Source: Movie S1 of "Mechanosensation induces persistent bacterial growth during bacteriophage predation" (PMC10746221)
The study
The authors grow Escherichia coli in a microfluidic perfusion chamber, trapped between a cover glass and a layer of PDMS so that single cells grow into flat, one-cell-thick microcolonies. They perfuse the chamber with the lytic bacteriophage T7 and follow the bacteria by single-cell time-lapse microscopy. Experiments use strain MG1655 or isogenic mutants; wild-type MG1655 has no known resistance or immunity to T7.

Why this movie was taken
It is part of the basic description of the assay. The cells express cytosolic GFP (shown in grey; bright areas are cell interiors). They are perfused with rich medium (LB) for 4 hours, then with LB containing high-titer T7 (about 10^7 per mL) for 11 hours. The phage is not visible. A "Bacteriophage Perfusion" label is printed on the later part. Single panel, 100X magnification, clock in minutes from 0 to 900, 301 frames (about 3 min apart). Scale bar 5 µm.

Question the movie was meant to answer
How do the bacteria in a confined microcolony behave over time before and during phage perfusion, and does behaviour depend on position in the colony?

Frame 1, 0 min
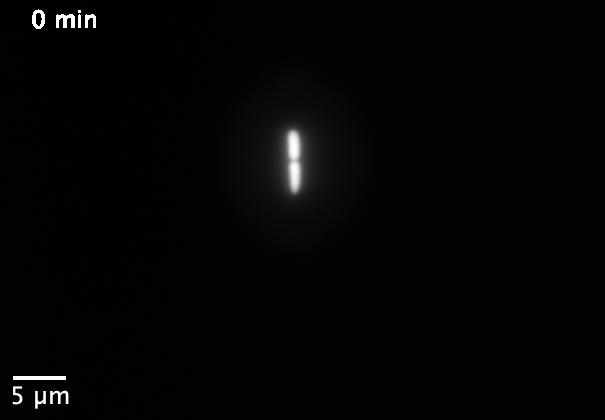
The system is a founder of an E. coli clone, pressed between glass and PDMS so that its descendants must spread sideways as a single layer of cells. Each rod lengthens by inserting new wall along its sides, then the FtsZ-guided division machinery builds a septum at mid-cell. In rich LB at 37 °C, a cycle typically takes 20 to 30 minutes. Cytosolic GFP fills each cell, so it reports where intact cytoplasm is, and its sudden loss would report a burst envelope.

T7, which arrives after 4 hours, normally binds lipopolysaccharide, injects its DNA, takes over transcription with its own RNA polymerase, and lyses a well-fed host in roughly 15 to 30 minutes. Wild-type cells have no known defence, so the experiment asks whether packing and position in the colony alter that outcome, perhaps through phage access or through the hosts' physiological state.

At present, before any phage, the founder is finishing division or has just done so: two equal sisters, each about 3 µm long, lie end to end, with GFP dipping sharply at the septum between them. Both are evenly bright, so their cytoplasm is intact, but this frame cannot tell whether it is already separated into two compartments. One frame also cannot show their growth rate.

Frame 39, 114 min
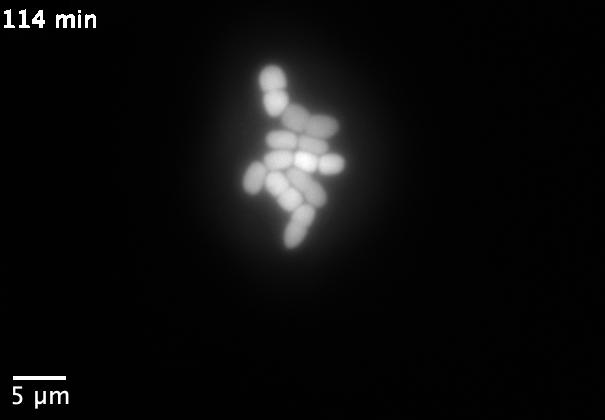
The clone is growing exponentially and almost in step, from two cells to four by 39 min, eight by 75 and about fifteen now, with some still constricting. That is a doubling roughly every 37 minutes, slower than the 20 to 30 I cited. No cell has lost its GFP, as expected before phage.

Because sisters elongate end to end, the chain came under compression and buckled. By 39 min the middle cells had swung out of line and begun sliding past each other, so later generations packed side by side into a patch.

The cells have also become broad and stubby, many about 2 µm wide. Rich medium widens E. coli, but this much suggests that PDMS confinement makes them grow flat, as seen in shallow channels. GFP can be compared only between cells in the same frame, because each frame is displayed relative to its brightest cell, so a general loss or dilution of GFP cannot be read here. Sisters and cousins do differ in brightness, perhaps from differences in expression or thickness, with no clear centre-to-edge pattern yet.

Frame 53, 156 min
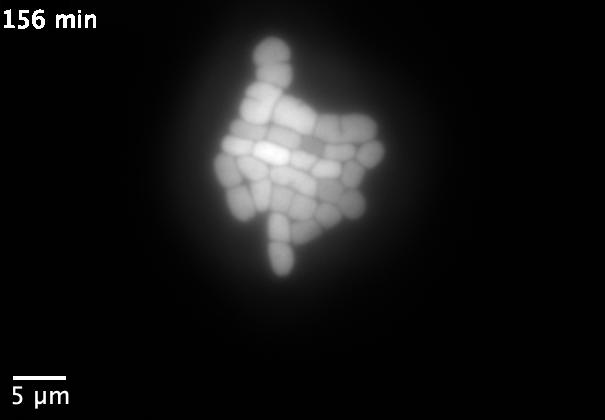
The clone has doubled again, from about fifteen cells to about thirty in 42 min, so growth remains exponential. The generation is still nearly in step: cells mostly lengthened and widened until about 135 min, then many septa closed between 141 and 156 min. No cell has abruptly lost its GFP.

The clone is now a nearly closed sheet. Growing cells have filled most gaps and press into one another, turning rounded rods into blocky shapes, while short chains still project at two ends.

A positional difference is emerging. Several edge cells, especially in one projecting chain, are over 3 µm wide, whereas many interior cells stay near 1.5 to 2 µm. Interior cells are probably squeezed by neighbours, while edge cells can spread under the PDMS; a slightly raised roof over the centre could also contribute.

One interior cell is falling behind. Born at about 130 min slightly brighter than its sister, it has since faded below her and become angular between its neighbours. A change that fast after birth does not fit a stable difference in expression; flattening by its neighbours or slow leakage of GFP is likelier.

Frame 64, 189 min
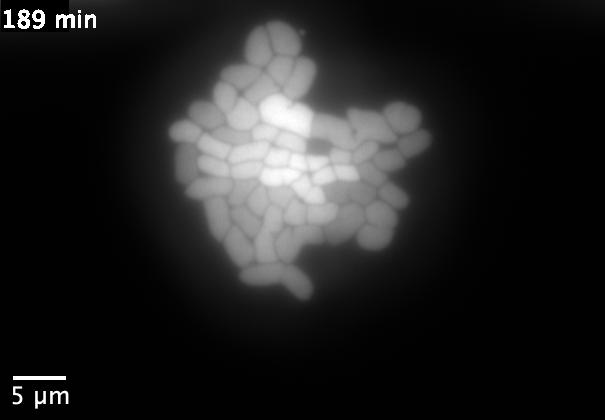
The clone has roughly doubled again in 33 min, to nearly 60 cells, so crowding has not visibly slowed overall growth. At one end of the clone, broad, rounded cells pinched in along the projecting chain's axis and now lie side by side, turning the chain into a lobe. Known division-site cues, Min oscillations and nucleoid position, follow cell geometry, so flattening probably redirected the septum. The opposite chain bent as its terminal cell swung sideways.

Division looks less orderly in some wide cells: the large bright cell kept enlarging with a one-sided notch for 20 min or more.

A centre-to-edge pattern is now clearer, with small, bright cells inside and broader, dimmer ones outside. Thickness, expression and overlapping out-of-focus light could all contribute.

The fading interior cell has dropped to about three quarters of its sister's GFP signal and has neither grown nor divided while its neighbours multiplied. It may be damaged and leaking GFP, before any phage, although light from its neighbours hides how much is left. No cell has suddenly burst.

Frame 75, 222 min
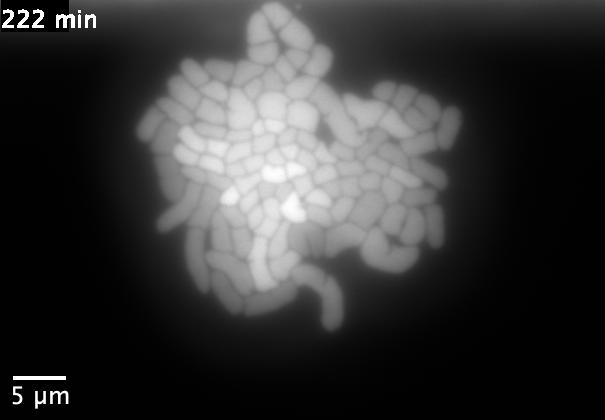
The clone has almost doubled again in 33 min, to roughly 110 cells, still before phage. Its interior keeps producing small cells that push the outer ones outward, so growth has not stopped in the crowded centre. Many rim cells are now long, curved rods: the one trailing from the lower chain roughly doubled its length and hooked round. Broad cells are therefore not the rule at the edge, as I suggested earlier.

The large notched cell finished its septum by about 201 min, giving two wide daughters that dimmed. Meanwhile two small, wedged interior cells brightened within about 20 min. That is fast for accumulation of a stable protein, so neighbours are probably squeezing or tilting them into a thicker light path. Beside one, a few cells have become faint and indistinct, perhaps through tilting.

The dim "cell" lost its outline between 195 and 201 min, leaving an angular dark gap as neighbours shifted. It was probably a dead ghost, or just a gap lit by neighbours.

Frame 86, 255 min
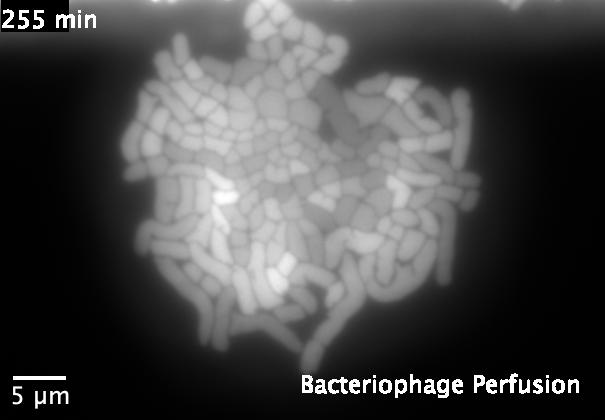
Growth is shifting to the clone's rim. Outer rods lengthen quickly: the trailing hooked rod roughly doubled and straightened, and a rod along the opposite flank nearly doubled too. The large rounded cells inside barely enlarged and did not divide in 33 min, so my statement that growth persists in the crowded centre no longer holds for all of it. Compression or poorer nutrient supply are likely causes.

The GFP pattern is also reversing. Much of the centre has dimmed, including one of the wedged bright cells, while brighter cells now lie toward the periphery. The other wedged cell stayed bright and neighbours joined it, as expected if squeezing thickens cells there. A long cell beside the dark gap faded gradually, beginning around phage onset, so lysis is an unlikely cause.

T7 has been perfused for about 15 min without a visible burst. At 10⁷ per mL, known adsorption rates imply tens of minutes before a typical cell is hit, plus the latent period.

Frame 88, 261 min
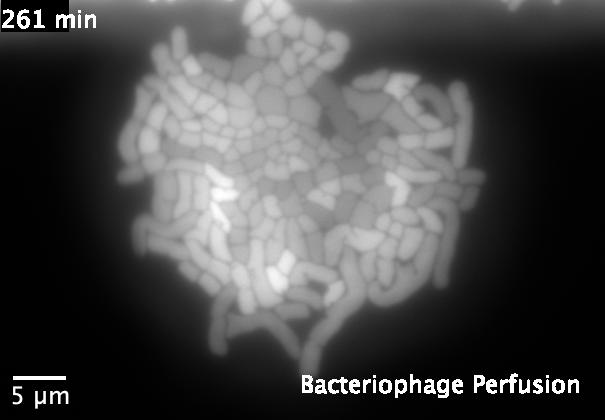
The phage attack has probably begun, and the first loss is at the clone's edge. A long, curved outer rod, or two lying end to end, still had its outline and GFP at 258 min and was gone by 261, while the cells just inside it and the rod beside its outer end remain intact. A loss within 3 min fits T7 lysis: the phage holin opens the inner membrane, lysozyme cuts the wall, and the cytoplasm spills out. Detachment into the flow is the alternative, since no burst or debris was caught.

At 21 min after the switch, T7's latent period implies infection soon after phage arrived. My estimate of tens of minutes was for a typical cell; a few unlucky cells among more than a hundred should be hit much earlier. Outer cells meet phage first, and their fast growth supports rapid lysis, but one loss does not establish a positional rule. Any progeny released would now be next to newly exposed inner cells. The crowded interior did not visibly change.

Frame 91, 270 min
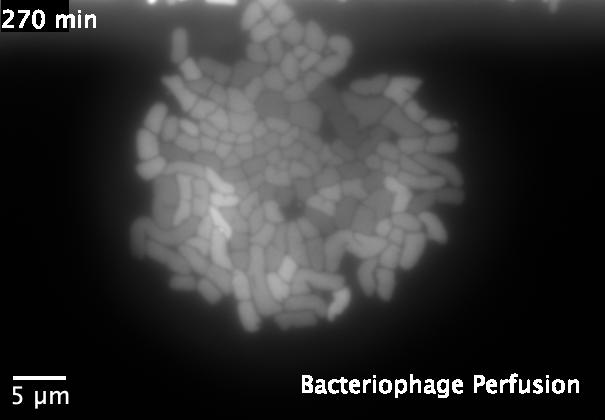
T7 lysis is now stripping the clone's rim. One curved outer rod disappeared by 264 min and the long trailing rod by 267. By 270, most of the remaining long outer rods around both flanks and the far end had gone, while cells just inside kept their GFP and position. Such widespread, abrupt loss favours lysis over wash-off. A central cell also darkened by 270, where flow could hardly carry it away, so position biases death but does not fully protect.

This cluster came too soon after the 261-min loss to be mostly its progeny's second round. Many rim cells were probably infected within minutes of one another, so my estimate of tens of minutes for a typical cell was too slow for the edge. Flow may speed phage delivery, and long cells offer more receptors. Edge cells' faster growth could also shorten latency. A second clone now reaches the field's edge beside the projecting lobe, so bursts there could add phage too.

Some rim cells and the projecting lobe survive. The survivors' apparent dimming is not a loss of GFP: the neighbouring clone's much brighter cells now set the display scale.

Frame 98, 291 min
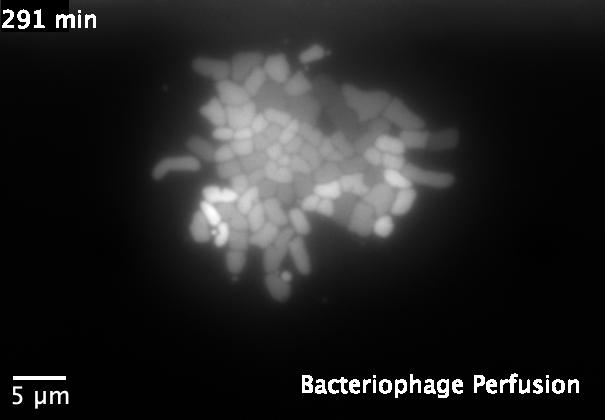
T7 lysis is advancing inward, as cells sheltered at 270 min become the new rim and disappear in turn. Losses came unevenly: part of the left flank by 273 min, the lobe's tip and much of the lower right by 282, fewer by 285, then many cells on both flanks and along the bottom by 288. That largest loss, about equal to the first stripping of the rim, came about 18 min after it, close to a T7 latent period, so progeny from those bursts probably contributed along with perfused phage. Roughly half the clone's area remains, mostly its small-celled core.

The neighbouring clone was hit on the same schedule: its bright cells at the field's edge were mostly gone by 273 min and the last by 279. Killing is therefore not peculiar to this clone, and phage from either could reach the other.

Exposure does not fix when a cell dies: one curved rod stayed intact after losing its neighbours, perhaps infected later. A rounded cell at the lower edge now has a small GFP-bright body beside it, possibly a bleb from a weakened wall or lysis debris. The central gap had nearly closed by 282 min, probably as neighbours expanded or shifted into it.

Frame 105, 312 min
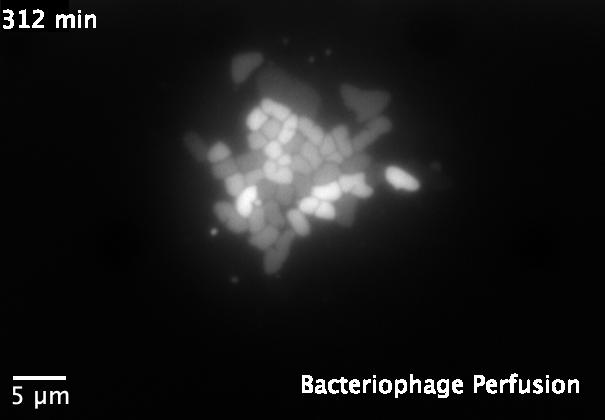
T7 lysis has become a steadier inward erosion, with losses in nearly every interval rather than one large wave, as expected once infections fall out of step. The upper-left cells went between 297 and 300 min, the bright lower-left group by 303 and most of the right cluster by 309; about half the cells remaining at 291 min are left. Surviving core cells barely shifted or grew into the freed space.

Some infected cells probably swell and bleb before bursting. One lower-left cell brightened modestly relative to the core after 294 min and carried a small body by about 309; similar bright cells with such bodies had already vanished. T7 normally shuts off host transcription, so thickening is likelier than new GFP. The right-hand cell, now isolated, keeps its GFP and a plump form about 3.6 by 1.9 µm after losing every neighbour, so its brightness does not need squeezing to sustain it.

Small specks left where cells disappeared support lysis over wash-off. Yet several broad, dim outer cells persist despite exposure, perhaps infected late or too inactive for rapid phage production.

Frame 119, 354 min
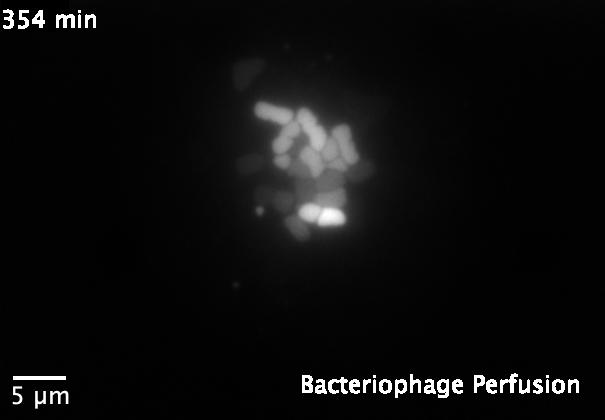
T7 killing continues, but more slowly: it took 42 min to remove a little over half of the visible cells, whereas the previous halving took 21 min. T7 goes on lysing even starved hosts, but its burst size depends on host growth (PMC13483400), so the crowded core's sluggish cells probably release fewer phage and may lyse later; restricted phage access could also contribute.

The isolated right-hand cell vanished between 321 and 324 min, about 12 min after losing its last neighbour. The bright lower-left cell dimmed slightly from 324 and vanished between 330 and 333 min, leaving its small side body behind. This supports envelope failure before lysis, with the bleb visible for over 20 min. Losses also opened dark gaps inside the clone, so death is not strictly outside-in.

The broad, dim outer cells instead faded gradually; two are now nearly gone. Slow GFP leakage or bleaching in inactive or damaged cells fits better than sudden lysis, so I would no longer call them simply survivors.

Meanwhile, some core cells, including the uppermost one, lengthened into rods as neighbours disappeared. Relief from compression or better nutrient access may be restoring growth, though infection cannot be excluded.

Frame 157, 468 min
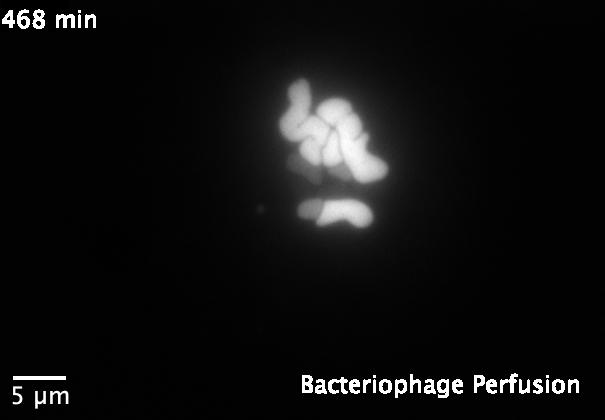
A few cells have switched from dying to outgrowing the attack, despite continued T7 perfusion. The last abrupt loss was the uppermost rod, between 381 and 384 min, so my 354-min suggestion that it was recovering was wrong. It first dimmed by about a third over nearly 30 min while its neighbour stayed steady, so GFP can leak or fall well before a cell disappears. After that no bright cell vanished, although dim ones kept fading; the upper survivors lengthened, bent and widened, fastest after 429 min, and the brightest lower cell nearly doubled its length. New boundaries in the upper cluster suggest some divisions, but elongation outpaces them.

Growth over more than an hour does not fit productive infection, because T7 shuts down and degrades the host genome. One central cell brightened as its neighbours enlarged, probably through renewed GFP synthesis. The lower cell's partner instead faded without growing, so outliving phage is not the same as recovering.

Resistant LPS-core mutants are possible, but several separated survivors among about 110 cells make a reversible state likelier. One guess is reduced receptor access, perhaps through stress-induced capsule: colanic acid overproduction is known to weaken T7 infection (PMC7553319).

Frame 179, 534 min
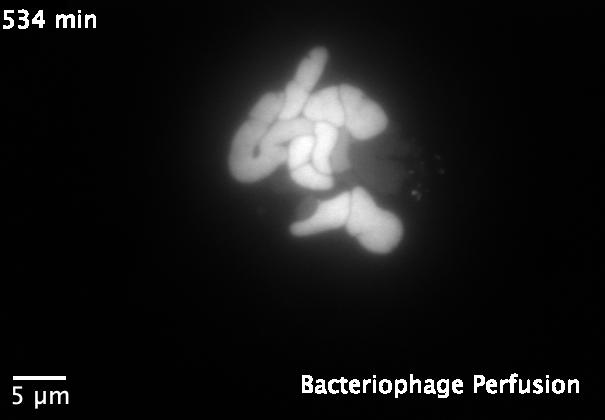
T7 is killing some of the regrowing cells, so renewed growth does not mean lasting resistance. Until about 513 min the survivors enlarged together and several divided: the lower cell had split in two by about 501 min and the broad top cell by 522. The fast-growing right flank swelled most.

The flank then died in two ways. Its large, rounded outer cell vanished between 516 and 519 min, as in a T7 burst. The lobed cells joined to it stayed in place and kept their outline while their GFP drained away over about 15 min, to less than half by 534, leaving faint ghosts and specks. A central cell beside them dimmed by about a third over the same period. Slow draining can therefore accompany phage killing, probably as leakage through damaged envelopes that did not rupture at once. Nearly simultaneous infection, or damage spreading from the first burst, could explain the timing.

I was premature to say at 468 min that survivors were outgrowing the attack. The flank's death supports temporary protection, probably lost as growth restored phage access or the capacity to make phage; chance escape from infection is also possible.

The left, top and lower lineages remain intact and growing, despite likely exposure to new progeny, so they may still be protected or already infected.

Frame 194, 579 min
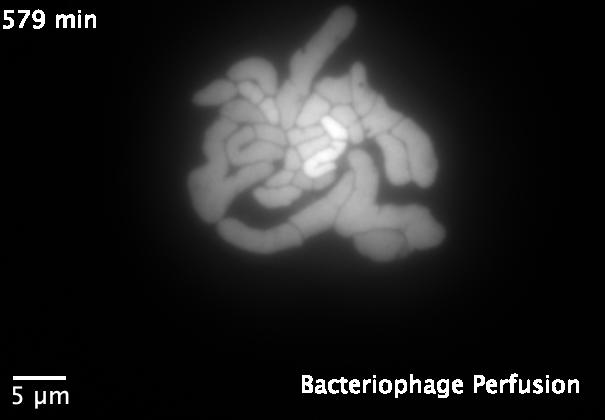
The surviving lineages are proliferating under continuous T7, and division is now catching up with the elongation that had outrun it. The clone's area has roughly doubled in 45 min, while about a dozen cells have become more than thirty. Septa have partitioned the swollen left and top-right cells, although the top rod still lengthens without a clear new septum. In the lower lineage, one arm divided and stretched toward the left group, while the bulbous partner branched before a septum cut off one lobe, probably a legacy of wide, flattened growth.

No growing cell visibly burst, even beside the flank that had just died. That outlasts a typical T7 latent period, so my suggestion that these lineages might already be infected looks unlikely; they are probably protected, whether reversibly or by mutation.

Most growing cells are now much dimmer than the bright central cells. Because the display follows the brightest cell, this is a relative difference: the central cells enlarged little, so slower GFP dilution or squeezing could explain their contrast. Their dim neighbour faded away gradually by about 564 min, again unlike a burst.

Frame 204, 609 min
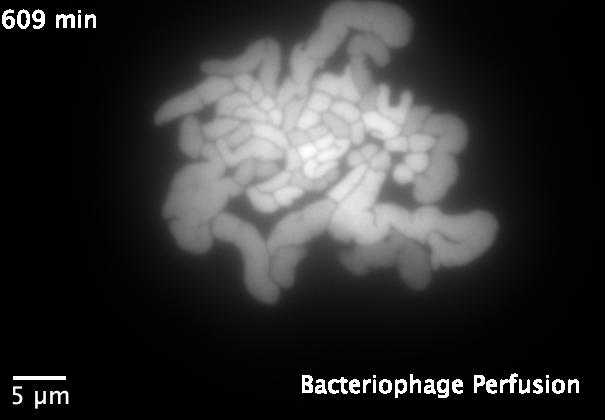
The surviving clone is back in rapid, mostly balanced growth despite 6 hours of T7. Its area grew by well over half in 30 min and cell number roughly doubled, near the pre-phage pace, with no visible burst. Protection is therefore being passed through divisions, although this cannot separate mutation from a heritable reversible state.

Septa are cutting swollen cells back to small ones, especially inside. The lower bulbous cell's inner arm pinched off a cell by 585 min that soon divided again. On the right, one arm became several small, brighter cells while its outer neighbour widened, dimmed and did not clearly divide. The small-bright-inside, broad-dim-outside pattern has thus returned, probably through confinement and cell thickness. The bright central cells also divided, so their contrast did not mark lasting inactivity.

Some shape control remains faulty: one cell grew two prongs. The lower lobe dimmed gradually while spreading and becoming ragged, suggesting thinning or GFP leakage. Elongation also buckled the lower-left chain outward.

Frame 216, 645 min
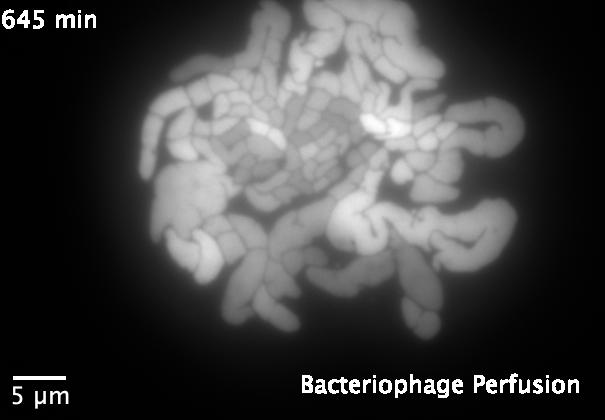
The surviving clone keeps growing under T7 without a visible burst, but expansion is again mostly at the rim. The right arm lengthened and folded into a hairpin, the top group grew out of view, and the lower-left chain split into a fan of shorter cells. Central cells barely enlarged while losing much of their GFP brightness, mostly after 621 min. The centre-bright pattern has therefore reversed, as it did around 255 min. With so little growth, dilution cannot explain this well; thinning, bleaching or reduced synthesis in nutrient-poor, compressed cells is likelier, though infection cannot be excluded.

The dim lower lobe was not failing, as my suggestion of GFP leakage implied: it resolved into rods, and one lengthened and formed a septum near its tip. The huge left cell still lacks clear internal septa, so division control remains uneven.

A lobe just below it brightened from about 627 min while lengthening and constricting. Thickening or renewed synthesis could explain that; cells that lysed earlier also brightened first, so its fate is uncertain.

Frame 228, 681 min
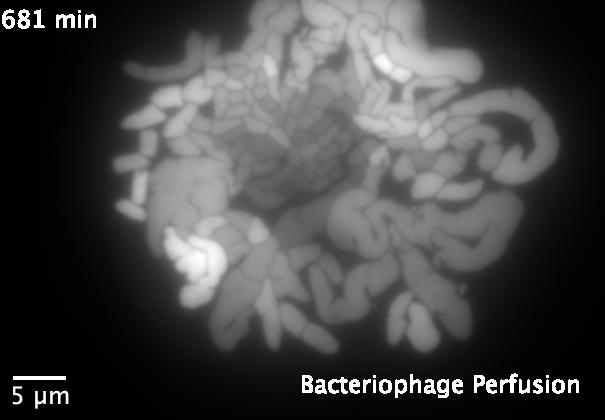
The surviving lineages keep growing at the rim after more than 7 hours of T7, without a visible burst. The bright lower-left lobe has become brighter still, lengthened and folded into a constricted clump. This favours a living, growing lineage over the pre-lysis brightening I considered, with renewed GFP synthesis or thicker cells as possible causes.

Growth under confinement is also buckling chains. The left outer chain stayed roughly in line until about 669 min, then its short rods swung into a zigzag, probably because elongation compressed it while weakened links between sisters acted as hinges. A dim lower rod bent into a W, while the right hairpin opened into a wide loop, still with few clear septa.

The core fades further but keeps its cell outlines an hour after dimming began, making lytic infection less likely there. Several swollen outer cells also dimmed with little enlargement, so compression alone cannot explain the fading; reduced synthesis, bleaching or thinning remain possible.

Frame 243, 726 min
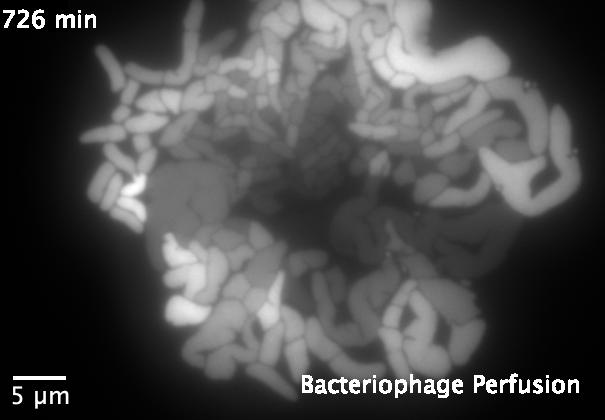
The surviving clone is separating into a growing, dividing rim and a fading interior, still with no visible burst. Septa partitioned the broad lower lobe into several cells between about 702 and 720 min. The bright lower-left clump also opened into distinct cells, confirming a viable lineage. On the right, the hairpin divided and its arms slid past each other by 711 min, as expected when elongating sisters are confined, while its inner end widened into prongs. The left chain packed side by side, and two of its cells brightened.

The swollen lower-right cells instead lost most of their GFP over about 35 min without enlarging. Dilution cannot explain this, and bleaching alone fits poorly beside brighter neighbours. Reduced synthesis or slow leakage from damaged envelopes is likelier, since T7 lysis is usually abrupt. Swelling itself is not the cause, because the large upper-right cell grew and brightened.

Parts of the core have now lost visible outlines, so my reassurance at 681 min no longer applies throughout; those cells may be dying.

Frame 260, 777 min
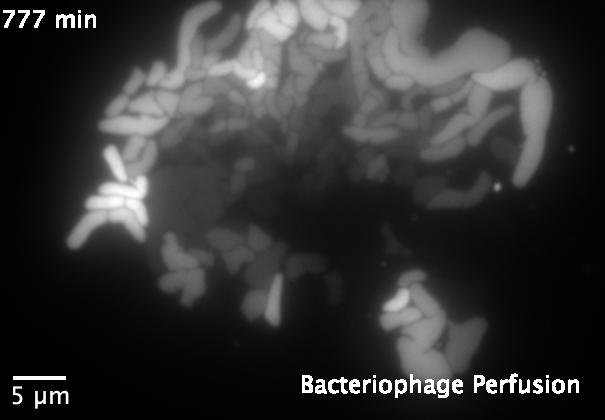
T7 is now destroying much of the regrown rim, after roughly 200 min in which proliferating cells showed no clear lytic burst. The first outer rod at the lower edge vanished between 735 and 738 min, more lower rods by 747, and nearly the whole partitioned lower lobe between 750 and 756. On the right, the large pronged cell and adjoining outer arm disappeared together between 765 and 768, leaving a bright speck. One hooked lower cell dropped to a ghost in place in those same 3 min before vanishing, favouring lysis over wash-off.

At 579 min I left stable mutation open; a resistant mutant shared by the whole clone now looks unlikely. Protection was probably inherited for several generations, then lost, although phage mutants that overcame resistance are possible. The waves, each taking touching cells almost at once, suggest that neighbours lost protection together or were infected by the same local bursts.

Several dim inner cells and one bright wedged rod remain despite new exposure, again suggesting that slow growth delays killing. Elsewhere, left-side rods brightened and splayed outward, but brightness alone cannot establish that they remain protected.

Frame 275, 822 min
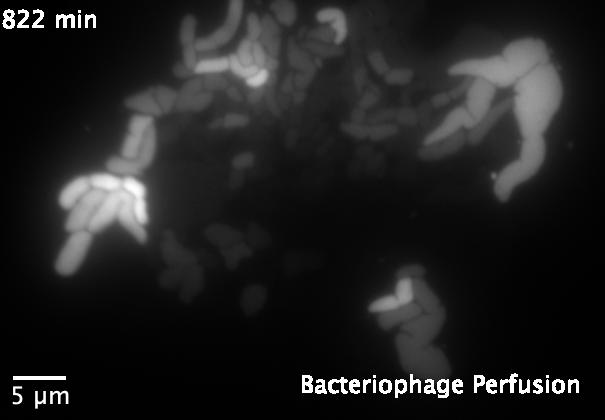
T7 is still stripping the regrown rim, but a few lineages beside the losses keep growing after nearly 10 hours of phage. Most abrupt losses came early: the wedged rod and a long left-flank rod were gone by 786 min, then more rods along the left and top disappeared by about 798. The wedged rod's quick loss weakens my 777-min suggestion that slow growth was delaying its death.

The bright left clump lost two rods by 798 min, but its remaining cells lengthened, broadened and fanned out, and one divided by 792. The right arm also widened and extended, while a small bright cell in the lower-right cluster grew into an L-shaped pair. Such growth argues against established T7 infection and favours cell-to-cell differences in protection, though chance escape remains possible.

The large upper-right cell instead faded over about 40 min, as did many dim inner cells. Slow GFP leakage from damaged envelopes is likelier there than an abrupt burst, whether or not infection caused it.

